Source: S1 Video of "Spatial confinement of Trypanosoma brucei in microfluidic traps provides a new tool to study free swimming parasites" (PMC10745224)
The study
The authors make PDMS-on-glass chips holding arrays of microfabricated traps of different shapes (hydrodynamic traps, rails, short- and long-armed V shapes), load live, motile, cultured procyclic-form T. brucei, and compare how the parasites behave around each design. Each parasite has a single flagellum and is about 20-25 µm long and 2.5 µm wide.

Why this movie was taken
It is the example for the hydrodynamic trap design. Each trap has two levels: two separate columns forming an open arch, and a continuous level (32 x 20 µm); a 12 µm gap in the first level is the entrance. Parasites were loaded by hand through the inlet; there is no continuous flow afterwards. Bright field, single panel, no fluorescent marker. The cell line is not stated for this movie, probably the parental line 2913. The printed clock runs from 00:00:00 to 00:00:28, read as 28 s (the caption says 20-30 s); the file has 8 frames, so about 4 s apart if even. No scale bar.

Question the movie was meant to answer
How do the parasites move and behave in relation to these traps over about half a minute?

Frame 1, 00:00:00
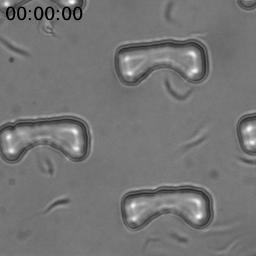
These are procyclic *Trypanosoma brucei*, the tsetse midgut stage, swimming among PDMS traps. A subpellicular microtubule corset keeps each cell long and springy. One flagellum leaves the pocket near the posterior end and runs forward attached along the body. From other work, dynein-driven waves travel mainly from flagellar tip to base, pulling the cell forward tip first while the attached body bends and rotates; base-to-tip waves can reorient it. With no continuous flow to push cells into the traps, their own beating, plus any residual drift, must bring them in or out. The movie asks whether a concave wall holds such swimmers: the 12 µm entrance is narrower than a cell is long but far wider than its body.

At the start, the parasites are scattered, most of them in open fluid. One bends into a hook at the mouth of the upper trap, and another lies just below the left trap's arch, blurred and apparently short, so probably tilted out of the focal plane. Below it, a gently curved cell tapers to a faint thin extension, probably its flagellated anterior. The varied curvature fits cells caught mid-beat, but one frame cannot show who is swimming, or whether either cell near an arch is confined.

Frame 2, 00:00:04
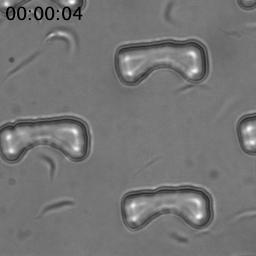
The population splits into parasites that relocate within four seconds and parasites that stay put. Cultured procyclic cells elsewhere average about 15 µm/s with wide spread (PMC3008729), enough to cross much of this field between frames. That fits the new set of cells in open fluid, including a strongly arched one and a straight one at upper left, which cannot be traced back. One slower swimmer probably can: the parasite in open fluid between the upper and lower traps seems to have slid about 19 µm along its own axis toward the left trap's side, roughly 5 µm/s, and now looks thinner and fainter.

The hooked cell has left the upper trap's mouth; the slender body now against one arm tip may be the same cell straightened out, so the arch did not hold its position. Under the left arch, a parasite remains but now lies in focus as a longer curve, supporting the earlier guess of tilt. The cell below it flattens its bend almost on the spot, probably beating without net progress or partly tethered. Two others, above the upper trap and below the lower one, keep the same pose, so are probably adherent or inactive. Staying near a trap therefore does not itself show capture.

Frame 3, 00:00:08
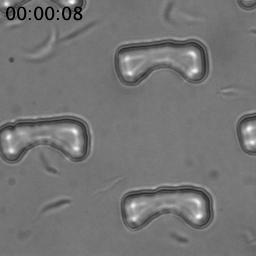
Some parasites appear to be swimming along their own axes, while others move without leaving their spot. The straight cell at upper left probably advanced about 20 µm past its curved neighbour, and a faint slender cell between the left and lower traps probably slid about 15 µm the opposite way. That is roughly 4-6 µm/s if I have matched them correctly, and the opposing directions would fit self-propulsion rather than shared drift. The arched cell, if it is the same one, has reversed its curve and turned, as a body driven by its attached flagellum can.

Under the left arch, the parasite keeps its inner end near the wall while its outer end swings sideways. It is alive and flexing, probably pivoting on a loose contact, though two frames cannot establish adhesion. The cell below it stays put, its faint extension shifting slightly. The upper arch is now empty: the slender cell has left its arm, perhaps for the open fluid beyond, so wall contact was brief.

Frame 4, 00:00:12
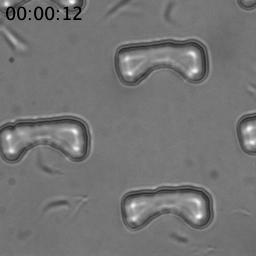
The free swimmers keep a heading rather than tumbling in place. The straight cell from the upper left has probably gone another 16 µm along its own axis, past the upper trap's closed side. The slender cell between the left and lower traps has probably slid about 11 µm further the opposite way. These runs of roughly 3-4 µm/s strengthen the earlier matches and the case for self-propulsion over shared drift. Repeated flagellar waves, probably mostly tip to base, would sustain such movement. The arched cell, if it is the one at the far left edge, has straightened and turned.

The slender cell now meets the lingering curved cell below the left trap: its body is sharply kinked, and the kinked part reaches to within about 2 µm of that cell's end. Whether they touch, or lie at different depths, one frame cannot tell. The lingering cell flexes only slightly, still in open fluid, so lingering does not require an arch.

Under the left arch, the parasite changes curvature but still stays put, with its inner end near the wall. The two inactive cells hold their poses. The upper and lower arches stay empty, with no new entry visible in this frame.

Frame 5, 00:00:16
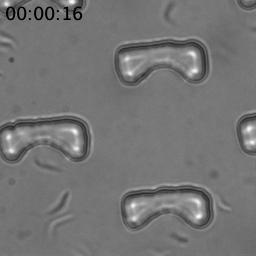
Swimmers keep passing through without being caught, and the encounter in open fluid deepens. The slender cell, if matched correctly, has slid about 10 µm further on its heading, roughly 2.5 µm/s, bending as it passes beneath the lingering cell below the left trap. It has slowed step by step as it approached. Crowding by its neighbour could slow it, but so could a weaker beat or swimming out of the image plane. The lingering cell has straightened and rotated by about 40°. Contact or flow from its neighbour could have turned it, but its own flagellar beat could do so too.

The parasite under the left arch has moved its inner end a few micrometres from the wall while its outer end stays nearly put. This weakens my earlier idea of pivoting on wall contact: it is probably flexing with little net thrust, or touching the glass.

A faint parasite has probably swum about 8 µm to the lower trap's outer side, outside its arch. The straight swimmer is gone, consistent with continuing out of view. Both inactive cells are unchanged, and the upper and lower arches remain empty.

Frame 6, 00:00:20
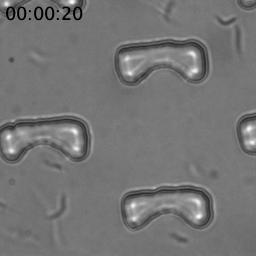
The slender parasite appears to change course by bending one end first. At the last frame it was kinked away from the lingering cell; now its whole body lies along that new direction, fainter and probably leaving focus. The flagellar tip usually leads in *T. brucei*, so an anterior bend could steer the cell, though the close encounter may have helped turn it. Its run has nearly stopped: its centre has shifted only about 4 µm, and one end still lies against the lingering cell.

The lingering cell folds into a deep bend almost on the spot: it is actively beating but making little net progress. Under the left arch, the parasite's outer end stays put while its inner end fades, so its shorter outline probably reflects tilting rather than escape.

A faint parasite has probably swum about 16 µm along the outside of the lower trap to beyond its closed side, roughly 4 µm/s. Another faint one has appeared in open fluid at the upper left, and two sharper ones beyond the upper trap. A pale streak, probably a passing parasite at another depth, crosses the inactive cell above that trap. It masks the cell's curve, but the uncovered parts lie where they did. The lower inactive cell is unchanged, and the upper and lower arches stay empty.

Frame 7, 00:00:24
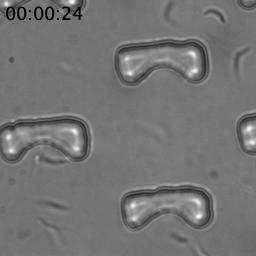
Two faint swimmers now head toward each other across the open fluid, which favours self-propulsion over shared drift. The one that passed the lower trap has probably gone about 18 µm further on the same straight heading, roughly 4.5 µm/s. The one at the upper left has probably advanced about 12 µm, roughly 3 µm/s, on a nearly opposite course. Both are blurred, so they probably swim above or below the plane of the sharper cells.

The parasite under the left arch now lies across the arch mouth, longer and mostly in focus, with one end at the inner face of an arm and the other turning out of focus. This supports the idea that its shorter outline was tilt, not escape. Both its ends have shifted during the movie, so fixed tethering at one end looks less likely. The lingering cell below reopens its deep bend into a nearly straight body, turned by about 75° with almost no travel. A slender parasite, probably its earlier neighbour, also turns beside it without progress.

Beyond the upper trap, one parasite has probably advanced about 8 µm along its axis (2 µm/s) and bent, while its neighbour reverses its curve and moves only a little. Such alternating bends fit flagellar waves flexing the attached body. The passing streak has left the inactive cell above that trap, whose curve looks as before. The lower inactive cell is unchanged, and the upper and lower arches remain empty.

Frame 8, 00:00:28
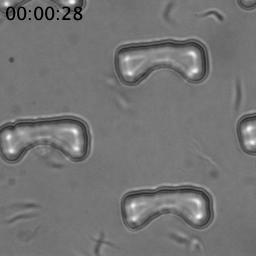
The parasites end the clip still moving past the traps, with only one remaining at an arch. The two faint swimmers have probably continued on their nearly opposite courses, each by about 16 µm (4 µm/s), and now lie close together just outside one arm of the upper trap. The straight course of each, and their opposing headings, argue against a uniform residual flow carrying them. A different match, with both moving the same way, would need one of them to reverse abruptly.

The parasite under the left arch has turned its inner end toward the apex and partly out of focus, while its outer end protrudes from the mouth. It is probably beating with little net thrust, held loosely by the wall or a surface, but this is one cell and no captures were seen.

The lingering cell has probably left, shifting about 10 µm to lie nearly parallel to a slender parasite, perhaps its earlier neighbour moving the same way. Its earlier stalling was then a phase rather than firm tethering. Beyond the upper trap, one swimmer has straightened and probably advanced 11 µm (about 3 µm/s), while its neighbour kinks in place. Two bodies cross below the traps, probably an overlap of separate cells. The lower inactive cell stays unmoved beside a curled newcomer.

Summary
Procyclic *T. brucei* move by beating one flagellum attached along a springy, microtubule-supported body. From other work, waves running tip to base pull the cell forward, flagellar tip first. Waves themselves are not resolved here at 4 s intervals, but their likely results are: bent, straightened and displaced bodies. With no applied flow, parasites reach traps mainly by swimming.

At 0 s a hooked cell lay at the upper trap's mouth; by 8 s that arch was empty and stayed so. Probable matches moved at about 2-6 µm/s: two swimmers in opposing directions in the first 16 s, and two faint ones that headed toward each other from 20 to 28 s. Uniform drift therefore cannot explain them all. Cultured procyclic cells elsewhere average about 15 µm/s (PMC3008729), and only the slower cells can be matched at this sampling. A parasite occupied the left arch in every frame, bending, tilting and turning. A cell below it flexed in open fluid until 24 s, with a slender neighbour from 12 s, then had probably left by 28 s. Two others, above the upper trap and below the lower one, stayed fixed without a clear change of shape.

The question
The movie answers partly. Most parasites swim around or past the traps, and the arches do not gather them over 28 s. Wall contact can be brief: the upper arch was occupied at 0 s, had a cell against an arm at 4 s, and was empty by 8 s. The lower arch stayed empty. Only the left arch held a parasite from 0 to 28 s, probably the same one, and it kept changing shape while gaining little distance. Capture is unproven, because it was already there at the start, and a cell in open fluid lingered almost as long (0-24 s). Trap efficiency needs more cells, longer recording and denser sampling.

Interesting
1. The lingering cell bent deeply at 20 s, reopened by 24 s and had probably moved by 28 s. It may switch between stalling and swimming, or have detached from the glass. I am moderately sure of the stall, less sure of the departure. High-speed imaging on treated and untreated glass, with beads to measure drift, would separate these.

2. A slender swimmer slowed from about 5 to 2.5 µm/s as it reached the lingering cell by 12 s, then made almost no progress from 16 to 24 s, while the lingering cell rotated by about 40° and later about 75°. Two cells, perhaps the same pair, lay nearly parallel at 28 s. Contact or flow between swimmers could slow, turn or align them; chance, overlap at different depths and mismatched cells are also plausible, so confidence is low. Tracking many encounters in three dimensions at several densities would test it.

3. Neither fixed body flexed convincingly in 28 s; the upper one only looked straighter at 20 s, when a passing parasite probably overlapped it. Both may be dead, adherent or debris, and I am moderately sure they were not beating strongly. Slow or weak beating between frames cannot be excluded. A viability dye with fast imaging for flagellar beating would tell.

